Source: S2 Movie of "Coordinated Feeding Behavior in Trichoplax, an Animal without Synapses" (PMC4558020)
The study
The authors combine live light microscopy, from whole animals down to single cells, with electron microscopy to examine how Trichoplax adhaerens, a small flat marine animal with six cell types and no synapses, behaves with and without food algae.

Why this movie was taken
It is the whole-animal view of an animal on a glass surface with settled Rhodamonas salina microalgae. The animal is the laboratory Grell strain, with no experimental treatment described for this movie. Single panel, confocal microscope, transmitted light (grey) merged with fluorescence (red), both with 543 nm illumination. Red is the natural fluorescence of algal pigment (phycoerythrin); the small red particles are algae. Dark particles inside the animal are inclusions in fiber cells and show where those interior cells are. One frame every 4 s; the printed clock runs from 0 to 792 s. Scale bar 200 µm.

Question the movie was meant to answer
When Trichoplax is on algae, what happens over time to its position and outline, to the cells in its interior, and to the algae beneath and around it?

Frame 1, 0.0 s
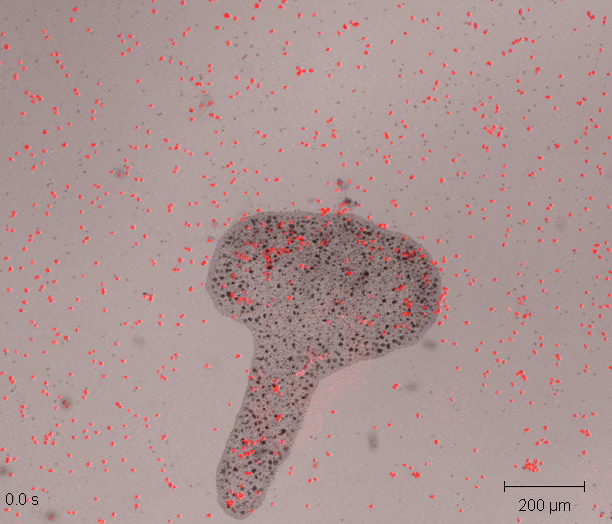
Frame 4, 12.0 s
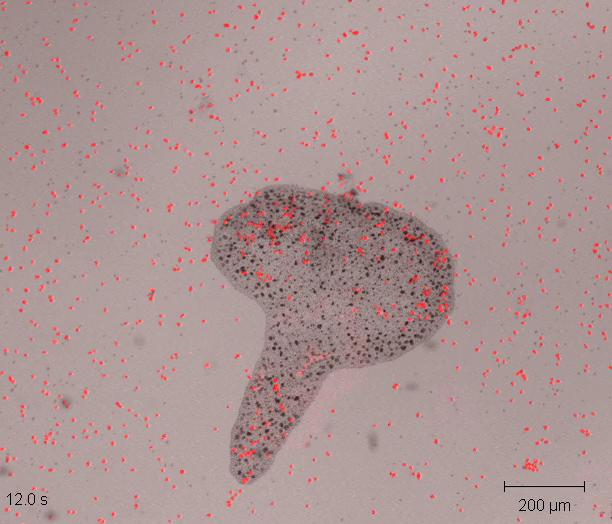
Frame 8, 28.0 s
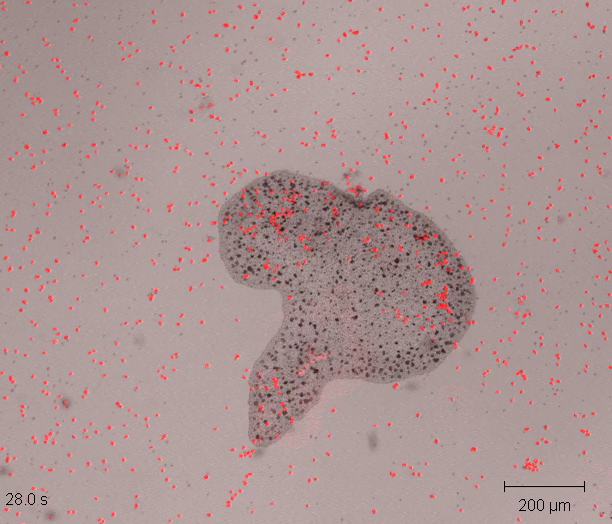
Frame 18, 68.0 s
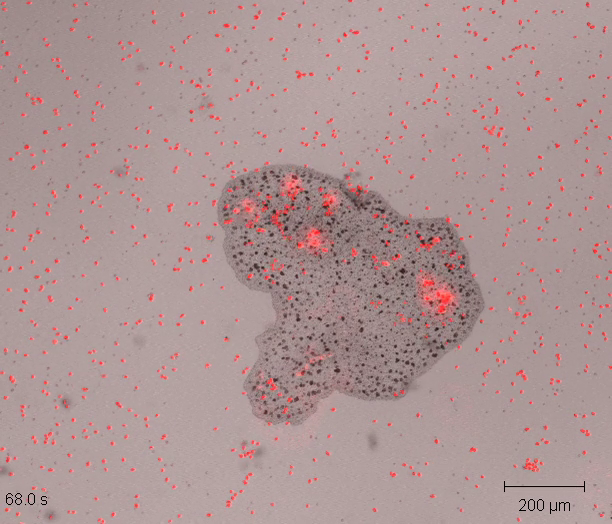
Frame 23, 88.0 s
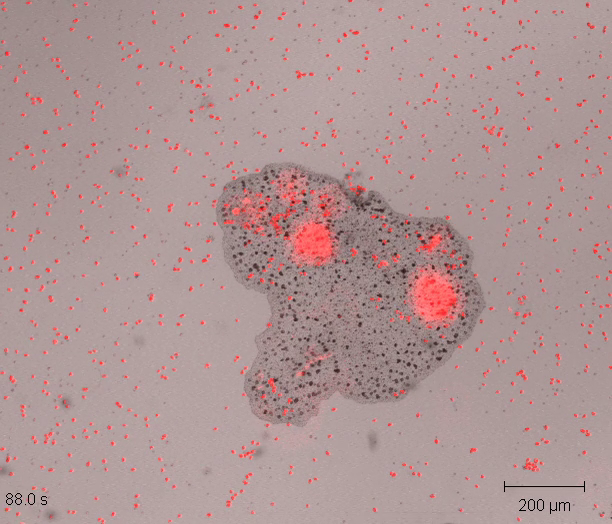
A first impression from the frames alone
A brief contraction coincides with near-simultaneous lysis at separate sites. Seen: the upper lobe and flank draw inward at 56-64 s and haloes appear at about six sites within one 4 s frame, with compact algae left between sites; the arm does neither. The pairing recurs at 464-472 s in the leading lobe. Established: lipophil granules lyse nearby algae within seconds, and some animals contract as they release (PMC12013895). Inference: in an animal without synapses, sites hundreds of micrometres apart need a shared cue, such as mechanical strain, a fast-spreading secreted peptide, or a common threshold set by stopping. Contraction could itself trigger primed lipophil cells, or secretion could trigger contraction; a 4 s interval cannot order them.

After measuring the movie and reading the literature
Nerveless animal twitches as it bursts its food
In both of the two meals filmed in one Trichoplax, an animal without synapses, part of the body drew inward within seconds of algae bursting at several places beneath it; which comes first, and whether one causes the other, cannot be told from this movie.

What cannot be decided comes first: this movie does not show whether contraction triggers release, follows it or shares a cue with it. Blocking contraction, stretching tissue and fast whole-animal imaging are all missing.

When Trichoplax feeds, lipophil cells burst algae beneath it. The first reader saw tissue draw in as algae burst at several sites. That coincidence is real in 2 of 2 meals of the one animal filmed. Tracking dark inclusions, a nearly still animal converges between frames 15 and 16 in the upper lobe and right flank, but not the arm; the outline loses 3% by frame 17. The head does the same at frames 117 to 118, without a trustworthy outline dip. By area contracting, these are the top 2 of 198 intervals, each just before red pigment spreads. Five main sites, up to 0.52 mm apart, brighten within one or two frames.

Several measurements limit the claim. A smaller contraction during gliding brings no lysis, the lower flank contracts without local lysis, and the lobe converges again, more strongly, at frame 20 to 21. Contraction starts one frame before the main haze, but algae are already jolted in that interval and haze is slightly raised at some sites, so the order stays open.

Faster movies help only locally. In S3 algae jump at 33.35 s and convergence becomes detectable 0.1 to 0.2 s later, peaking near 34.0 s. That disfavours strain as the trigger there, in one field. But the noise floor is close to the rate of the contraction in S2, so a slower, earlier contraction could be missed, and S3 may show lifting of the lower surface. In S4 clumps are disturbed in turn across 217 µm in three frames, though two distant clumps start together, and field convergence appears only afterwards. A relay at a quarter to half a millimetre per second is an inference from the stated frame interval.

The source paper already reports near-simultaneous remote release and argues for a global signal; Figure 2 shows this event but skips the frame where contraction begins. Figure 3, stills of release, was not opened. The nearest paper, PMC12013895, states without illustration that some animals contract during secretion. What is left as new is the measured coincidence in 2 of 2 meals, its map, and a local order from one close-up field. My best reading is contraction as part of the discharge, starting at or just after first release (about 50%), with a shared cue next (25%) and strain as trigger third (17%).

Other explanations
(1) Contraction or strain triggers primed lipophils: about 17%. For: contraction precedes the main haze by one frame in 2 of 2 meals. Against: lysis lags secretion, algae are disturbed in the same interval, S3 shows the algal jump before detectable strain, and a gliding contraction gives no lysis. Needed test, not run: blocking contraction.
(2) One shared upstream cue (peptide, electrical or other) drives both in parallel: about 25%. For: the lower flank contracts where no lysis follows; the arm does neither; two distant S4 clumps start together. Against: diffusion from a single point is too slow for 0.5 mm in <=8 s (minutes at an assumed 200 µm2/s; inference), so it needs a relay or many sources.
(3) Independent firing on a common threshold: about 4%. Main onsets fall within one or two frames in both meals, but a shared threshold set by stopping is not excluded.
(4) Tracking artefact: about 2%. The peak precedes the main haze, the arm is not converging, and the outline dips independently in meal 1 (1 of 2 meals).
(5) Escape jumps of algae push the tissue: about 2%; unlikely to make a converging field hundreds of µm wide, but could contribute to the local S3 start.

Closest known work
PMC12013895 (opened, passages read): nearest. Same: 'Some animals contracted during lipid granule secretion', rims detach and reattach ('not illustrated'); SIFGamide elicits contraction in <1 min. Left as new: the timing, the map and the 2-of-2-meals coincidence with multi-site lysis.
PMC4558020 (source, opened): same synchrony and global-signal argument; no contraction at release in passages read.
PMC5612019 (opened, passages): ELP relay by positive feedback for ciliary arrest; lipophil release and churning absent from pauses without food.
PMC10133484 (opened, passages): area expands at feeding-cycle start, contracts at end; example images one per minute; cites ultrafast contraction waves (Armon 2018) as possible mechanical integration.
PMC6737977 (opened, passages): dorsal epithelium contractile, fiber cells reported contractile. Armon 2018 (PMC6217427) could not be opened.

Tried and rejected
Outline area alone: clean dip only in meal 1; meal 2 has segmentation jumps, so inclusions were tracked. First S3/S4 tracking script gave no output, replaced. Distance-from-algae split in S3 failed: the mask left only 3 windows. S4 timestamps illegible, so its speed rests on the paper's stated frame interval. S4 divergence is unreliable at steps 4-6. Algal displacement as pure tissue drag: weak correlation, r 0.25-0.40, so drag is partial at most. Fast imaging of the whole animal, contraction block and a pause without food could not be tested.

